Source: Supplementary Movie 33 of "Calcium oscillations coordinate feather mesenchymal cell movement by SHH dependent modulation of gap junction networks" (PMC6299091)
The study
The authors culture dorsal skin from chicken embryos, in which feather buds keep developing, and film calcium and cell movement while ion channels, gap junctions or Sonic hedgehog (SHH) signalling are altered.

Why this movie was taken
It belongs to the 4D (3D plus time) calcium recordings of Hamburger-Hamilton stage 34 feather buds treated with 5 µM cyclopamine, a blocker of SHH signalling. A virus makes cells express the calcium sensor GCaMP6s (green, brighter when calcium rises) and mCherry (red, reference for expression level). Left panel: fluorescence, apparently green and red merged. Right panel: apparently the GCaMP6s/mCherry ratio in pseudocolour, on a dark blue background; no colour scale is shown. The view is probably one virtual section; its plane, depth and orientation are not labelled. The printed clock runs from 00:00:00 to 08:36:30 (read as h:min:s); the methods give about 6 min between stacks for skin explants. Scale bar 50 µm.

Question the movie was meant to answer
How does calcium in the cells of the bud behave over time and space when SHH signalling is blocked?

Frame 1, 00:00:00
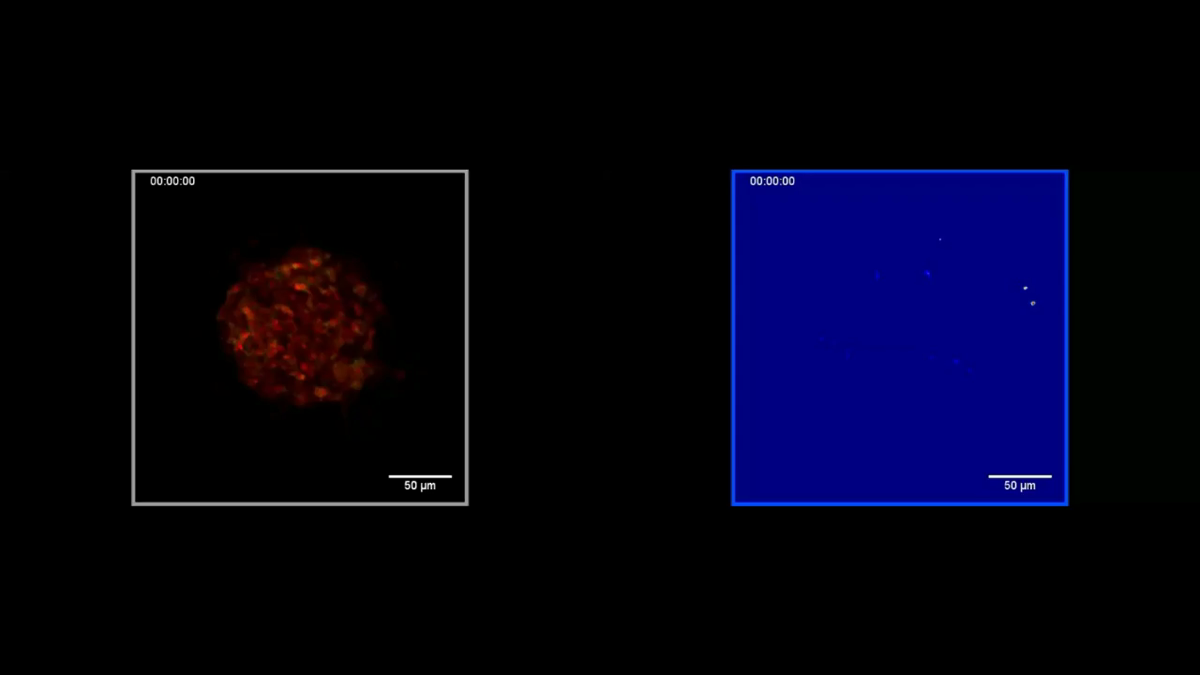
A feather bud pairs an epithelium with a dense core of dermal mesenchyme, and the rounded, roughly 130 µm cluster of labelled cells here is probably that core in section. In normal buds, the epithelium secretes SHH, which acts through Smoothened on the mesenchyme beneath as the bud grows out and tilts along the body axis. Calcium enters these cells through membrane channels or leaves internal stores, and gap junctions can pass ions and small messengers between neighbours, so electrically or chemically coupled cells could pulse together and coordinate their movement. Cyclopamine blocks Smoothened, and the experiment asks whether that calcium activity still arises, spreads and synchronises without SHH signalling.

At the start, the cells appear quiet. mCherry shows many closely packed cells with uneven expression, some rounded and some elongated, while GCaMP6s adds only a modest signal, most noticeable in a small group at one edge of the bud. The ratio is near its floor almost everywhere, with a few faint points within the bud; the brightest specks lie outside it, where scarce mCherry makes the ratio unreliable. Calcium is therefore probably low in most cells, but one time point cannot distinguish lasting silence from a pause between pulses.

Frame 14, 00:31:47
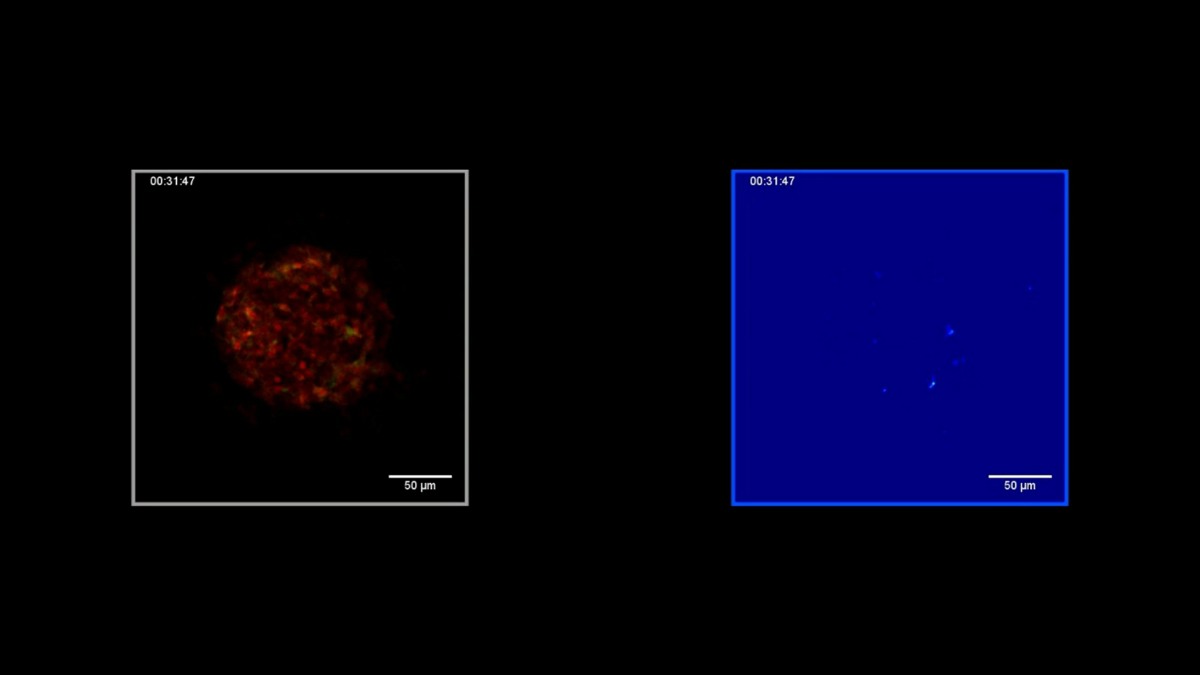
A few single cells now raise their calcium while most of the bud stays quiet. The clearest is a cell with an irregular, branched outline inside the flank that holds the small GCaMP6s-bright group; its GCaMP6s outshines its mCherry and its ratio climbs above its neighbours' only in the latest stack. A second cell, about 45 µm away near the bud's edge, brightens in that same stack, and a third is fainter. Cells between them stay near the floor, so these look like separate local rises, probably from brief channel opening or store release, rather than a wave or a bud-wide pulse. With stacks about 8 minutes apart on this clock, though, a fast wave could pass unseen.

Calcium signalling is therefore not abolished under cyclopamine, although how long the drug has acted is not given. The specks outside the bud have mostly faded, supporting their reading as ratio noise. The cluster largely keeps its shape.

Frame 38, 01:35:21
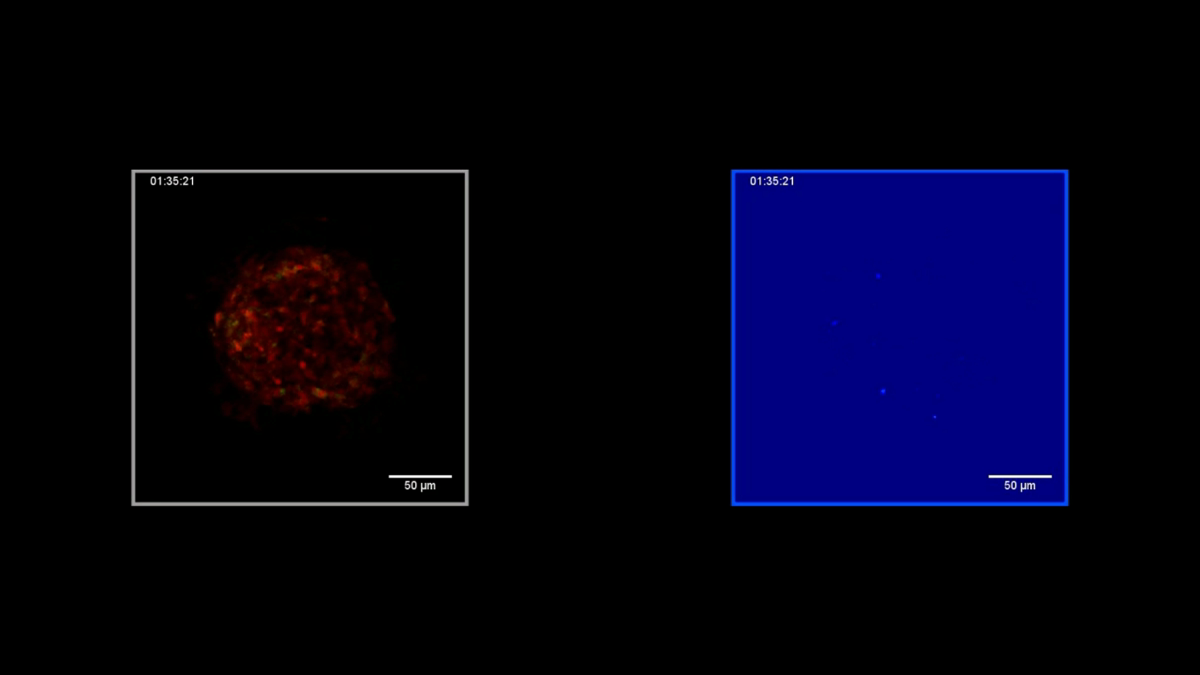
Calcium signalling stays sparse and local, with brief single-cell rises and one longer-lasting one. The branched cell was back near its neighbours' level by 00:39:43, as was the cell about 45 µm away, so each pulse faded within roughly one stack, probably as pumps returned calcium to stores or expelled it. No bright pulse appeared in the cells between them, so there is still no sign of a spreading wave, though a fast one could be missed.

A small, compact cell near the bud's edge behaves differently: its ratio stays raised but fluctuates for about an hour, strongest around 01:11–01:19 and weaker now. It may be pulsing repeatedly, or be a stressed cell struggling to clear calcium. On the flank opposite the branched cell, a small patch now gains GCaMP6s signal with only a faint ratio rise, so it is at most a weak event.

Under cyclopamine, then, single cells can still raise calcium, but no bud-wide synchrony shows at this sampling. The bud's outline barely changes.

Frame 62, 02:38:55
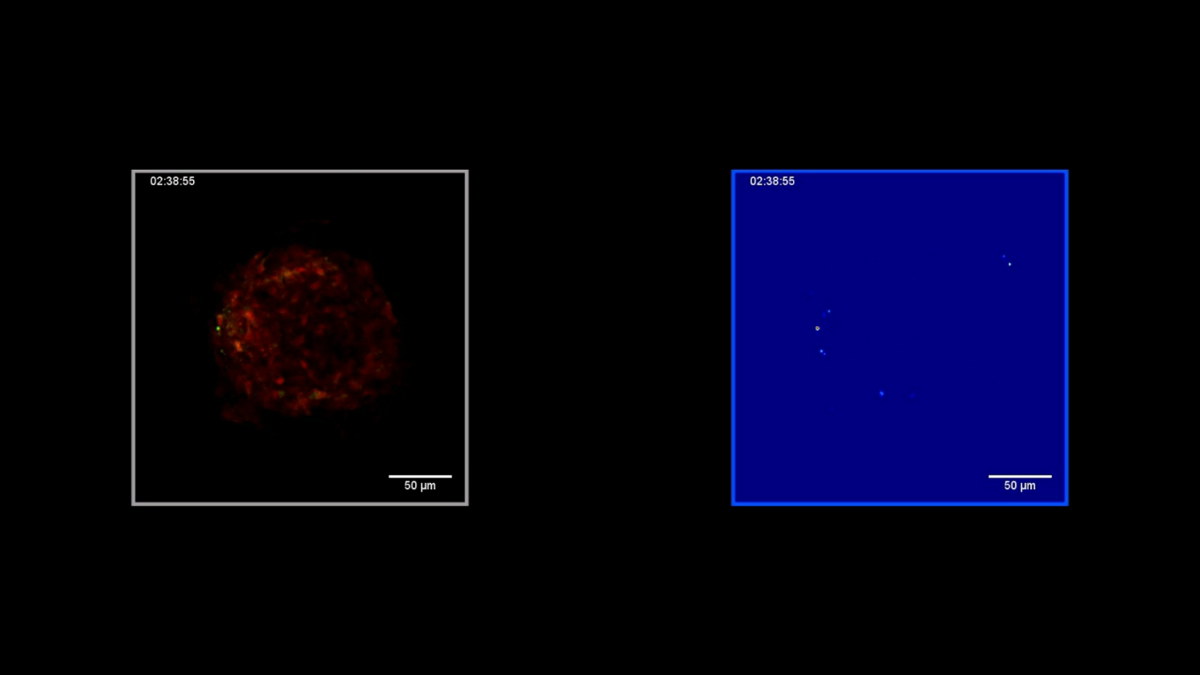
The bud core stays mostly quiet under cyclopamine, and the strongest new calcium signal sits at its margin, in several round bodies about 3–4 µm across, smaller than a whole cell. They already carried mCherry while their GCaMP6s was faint. Between 01:51 and 01:59 GCaMP6s rises about four-fold while mCherry rises far less, and it stays bright through 02:23 before the bodies merge or regroup and dwindle to mainly one by 02:38. That fits calcium loading in a blebbing or fragmenting surface cell better than autofluorescent debris, although a dying cell would also let calcium in. The bright specks well outside the bud carry little mCherry and remain doubtful.

Among the labelled cells, an irregular patch near one edge brightens modestly at 01:51 and is back down by 01:59. In that same stack a cell about 20 µm along the rim from the long-lasting compact cell pulses and then falls back by 02:07. The compact cell is at a dip just then, so the two are not in step. Its ratio rises and falls between stacks for another hour, with peaks near 02:07 and 02:23, without clearly returning to the floor, which favours repeated or prolonged calcium entry over a single pulse. No bud-wide synchrony appears.

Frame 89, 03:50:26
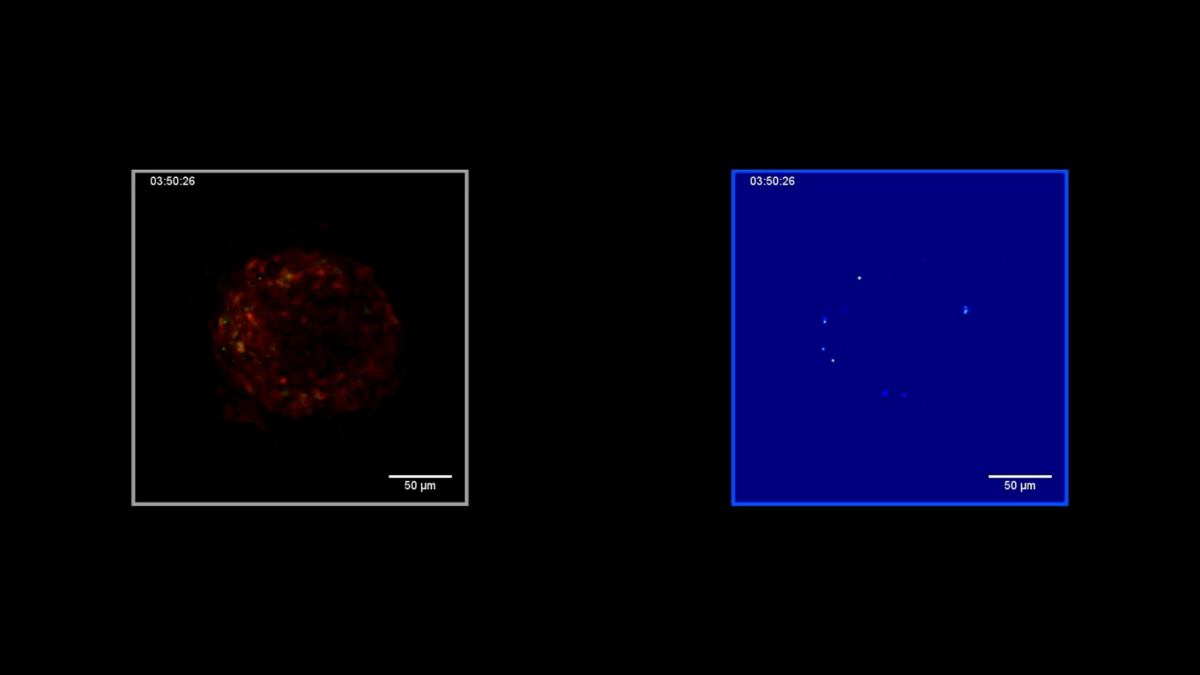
A few more cells now raise calcium, mostly near the bud's rim, and two sites about 10 µm apart take turns. On the flank where the branched cell pulsed earlier, one site flashes strongly at 02:54 and is quiet by 03:02. Its neighbour, only faint at 02:54, climbs through 03:02, is strong at 03:10–03:18 and silent by 03:26, just as the first site rises again, weaker but lasting, and irregular by 03:42–03:50. Since both sites show signal at 02:54, two neighbouring cells are likelier than one moving cell. Calcium or a messenger could pass between them through gap junctions, but independent pulsing would look the same at this sampling. Both have only weak mCherry, as does the tissue around them.

The long-lasting compact cell again has an active neighbour, about 17 µm along the rim and close to where the 01:59 pulse occurred. It climbs from 03:10, while the compact cell is weakening, and peaks at 03:26, and both are weak by 03:50. Their activity overlaps, but one pair does not prove coupling. An interior cell rises at 03:18, and faint, short rises elsewhere near 03:26 may be coincidence.

Most cells stay near the floor, so no bud-wide synchrony appears under cyclopamine. mCherry dims most in the interior, perhaps because the section now passes deeper into the bud or because the label bleaches, while the bud's outline holds.

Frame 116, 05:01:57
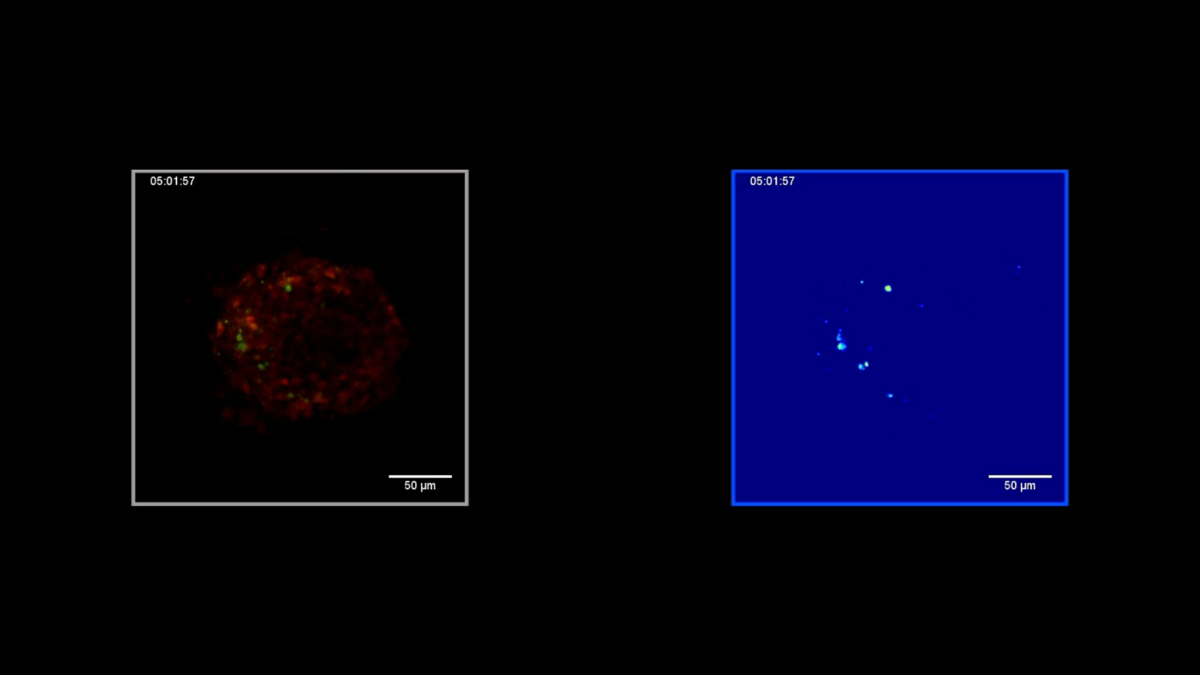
Calcium signals now cluster on one flank, where rounded, GCaMP6s-bright bodies light up in staggered order. First, though, a strongly mCherry-labelled cell elsewhere near the rim gives a clean pulse: its GCaMP6s triples at 04:06 and has fallen by about half at 04:14, with little change in mCherry. On the active flank a small body brightens sharply by 04:14. A larger one, about 5 µm across, is brightest at 04:22–04:30, and two more deeper in the bud are bright by 04:38, one of them gone by 05:01. The strongest event comes at 04:54, in the mCherry-rich cell about 8 µm from the 04:22 body: its GCaMP6s nearly doubles within one stack, and by 05:01 its ratio has halved.

That sequence would fit a signal passing between neighbours, but stacks this far apart cannot show it. These bodies carry as much mCherry as their surroundings or more, so their GCaMP6s surges probably report real calcium rises. Several last 15 minutes or more, and the 04:54 cell also loses about half its mCherry by 05:01, which could mean it is rounding up, bursting or leaving the section. Cells losing calcium control are therefore as likely as signalling. Away from this flank, another body is raised from 04:30 to 04:46, and a different spot about 9 µm from it takes over by 05:01.

On the opposite flank, the branched signal becomes compact and stronger at 03:58 in nearly the same place, favouring one cell changing shape, then disappears by 04:38. The compact rim cell recovers and stays raised. Activity is busier under cyclopamine, but local, with no bud-wide synchrony.

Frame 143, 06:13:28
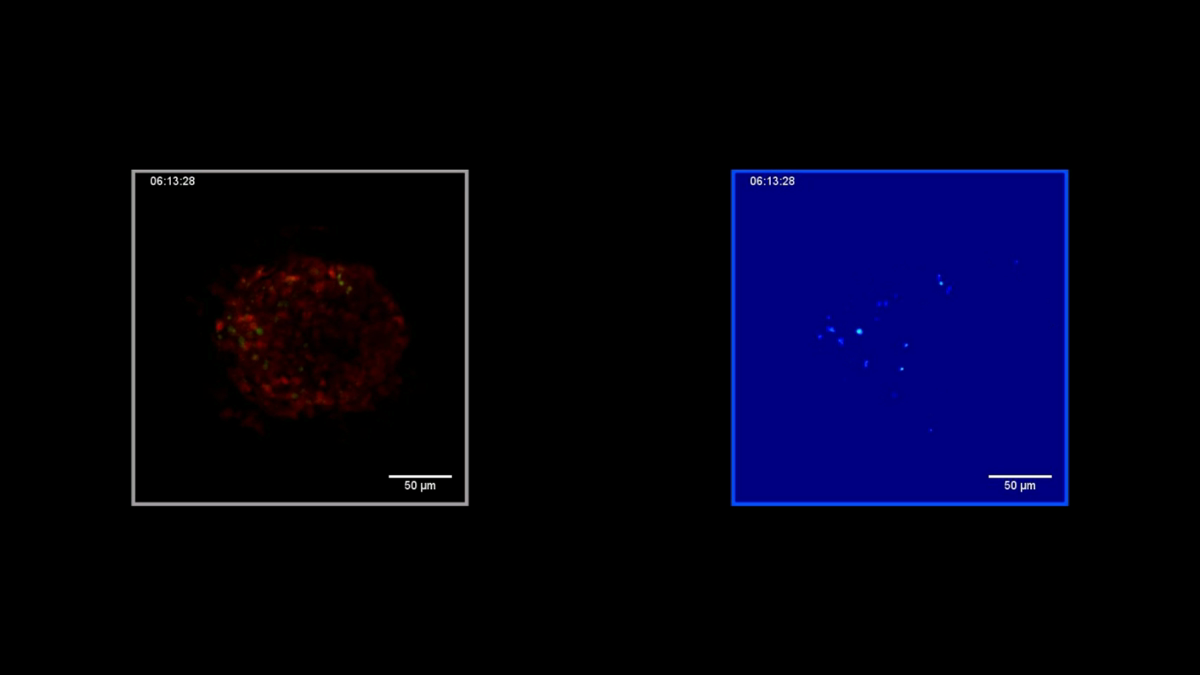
Calcium rises stay confined to individual cells or cell-sized bodies under cyclopamine, and they run at very different speeds. The mCherry-rich cell that surged at 04:54 is nearly back to the floor by 05:09, fitting a pulse that pumps clear or a cell losing its contents. A round body near the rim, roughly 60 µm away, strengthens at 05:09 and is gone by 05:17.

On the active flank, a body beside strong mCherry cells lights up at 05:17, is brightest at 05:25 and stays raised, weakening, through 06:13. A second, about 20 µm from it, appears by 05:33, peaks at 05:49–05:57 and is gone by 06:05. A third, about 40 µm from the first, is strong at 05:57–06:05 and gone by 06:13. Rises of an hour suggest continued calcium entry or poor clearance, possibly in stressed cells, whereas the third ends within about 15 minutes; their staggered timing shows no wave at this sampling.

Along the rim away from that flank, small spots build from 05:33 into a 10–12 µm chain by 06:13, perhaps parts of one elongated cell or a fragmenting one. The compact rim cell flickers lower and is close to the floor by 06:13. The half of the bud opposite the active flank stays mostly quiet, though its dimmer mCherry suggests less sensor in view there.

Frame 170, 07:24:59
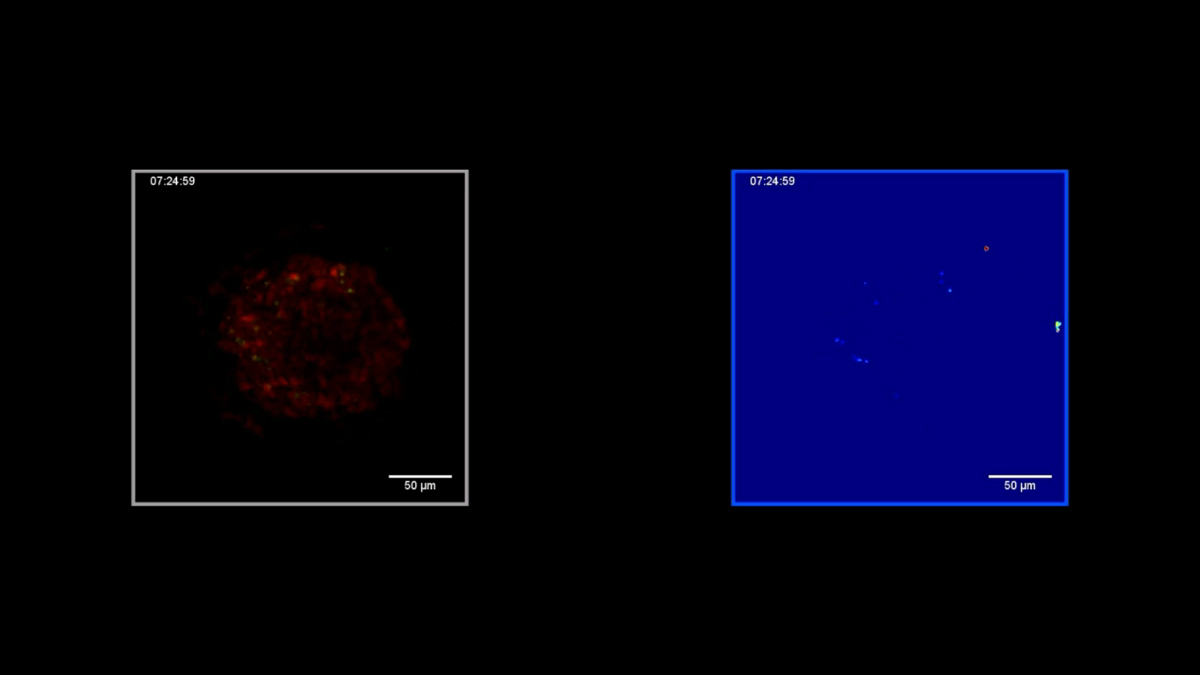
The bud's calcium activity now thins out on the active flank, without joining into a shared rhythm. The round body beside the strong mCherry cells is still high at 06:21, weaker at 06:37 and almost gone by 06:45. As it fades, a second body appears about 28 µm deeper by 06:29, persists to 06:53 and is gone by 07:01. Both are visible at 06:29–06:37, so this is not one migrating cell, and no cell between them lights up. The second body's mCherry is also lost when its GCaMP6s goes, so a cell already high in calcium may simply have left the section. Another brief rise appears at 06:45, inward from the rim chain.

Longer signals remain: the chain persists as separate points, its inner one strongest at 07:09, and a thin paired streak on the active flank lasts from 07:01. Sustained entry or poor calcium clearance, possibly in stressed cells, still fits.

A strong mCherry cell at that flank's edge also fades, so drift out of the section may explain part of the decline. The highest ratios, outside the bud where mCherry is scarce, probably reflect debris.

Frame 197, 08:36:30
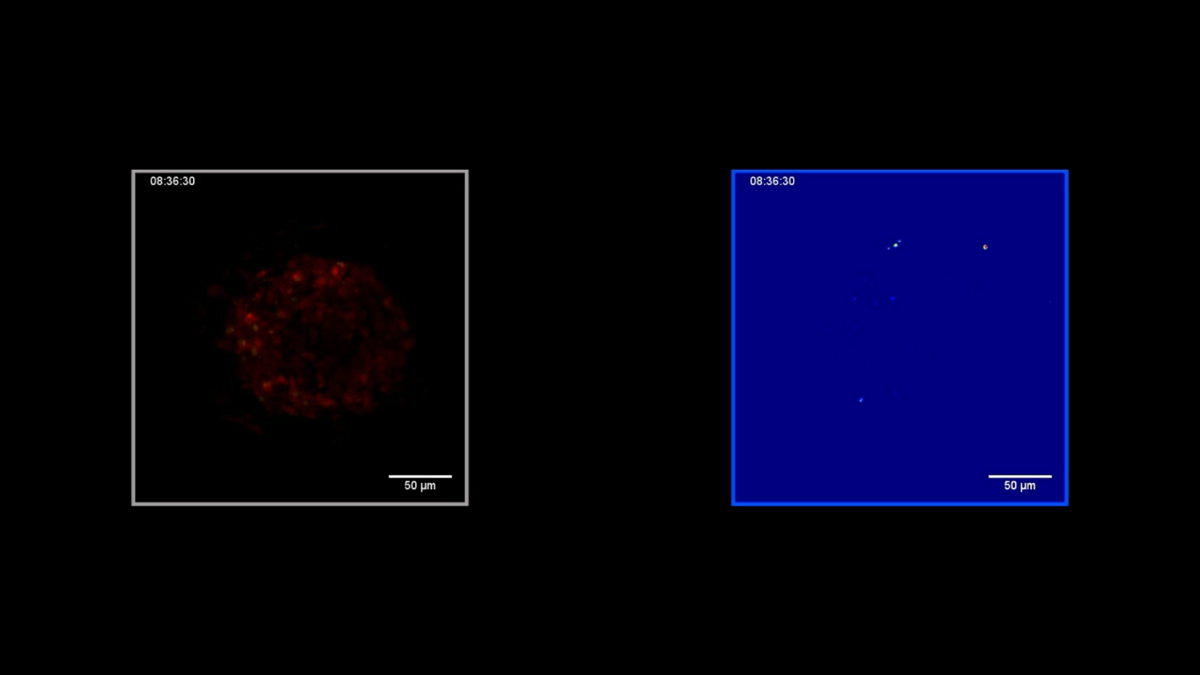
The bud becomes sparse under cyclopamine, then gives its largest calcium event of the recording. At 08:28 a patch about 19 by 14 µm in the otherwise quiet interior lights up, with GCaMP6s rising from almost nothing while its mCherry barely changes, and it is dark again at 08:36. That size fits one spread-out mesenchymal cell or a few neighbours firing together, perhaps through gap junctions. It appears in one stack only, so its spread cannot be followed, and it reaches only a small part of the bud.

Elsewhere the longer elevations end: the rim chain has sunk nearly to the floor by 07:48 and the paired streak on the active flank by 08:12, unless those cells drifted out of the section. Between these two regions, a round body about 5 µm across is raised at 07:40–07:48 and has faded by 07:56. About 20 µm deeper, another rises by 08:12, peaks at 08:20 and is weak by 08:36. A small spot near the first site is raised alongside it, but no cell between them lights up. At the bud's margin a spot with steady mCherry gains GCaMP6s at 08:12 and weakens from 08:28, so it is probably a real cell; the highest ratios, just outside the bud, probably reflect debris.

Calcium rises therefore persist with SHH signalling blocked, mostly in single cells and at least once in a larger patch, without bud-wide coordination in this section. Weakened gap-junction coupling could explain this, but fast waves could be missed, and attributing the pattern to lost SHH signalling needs a matched untreated bud.

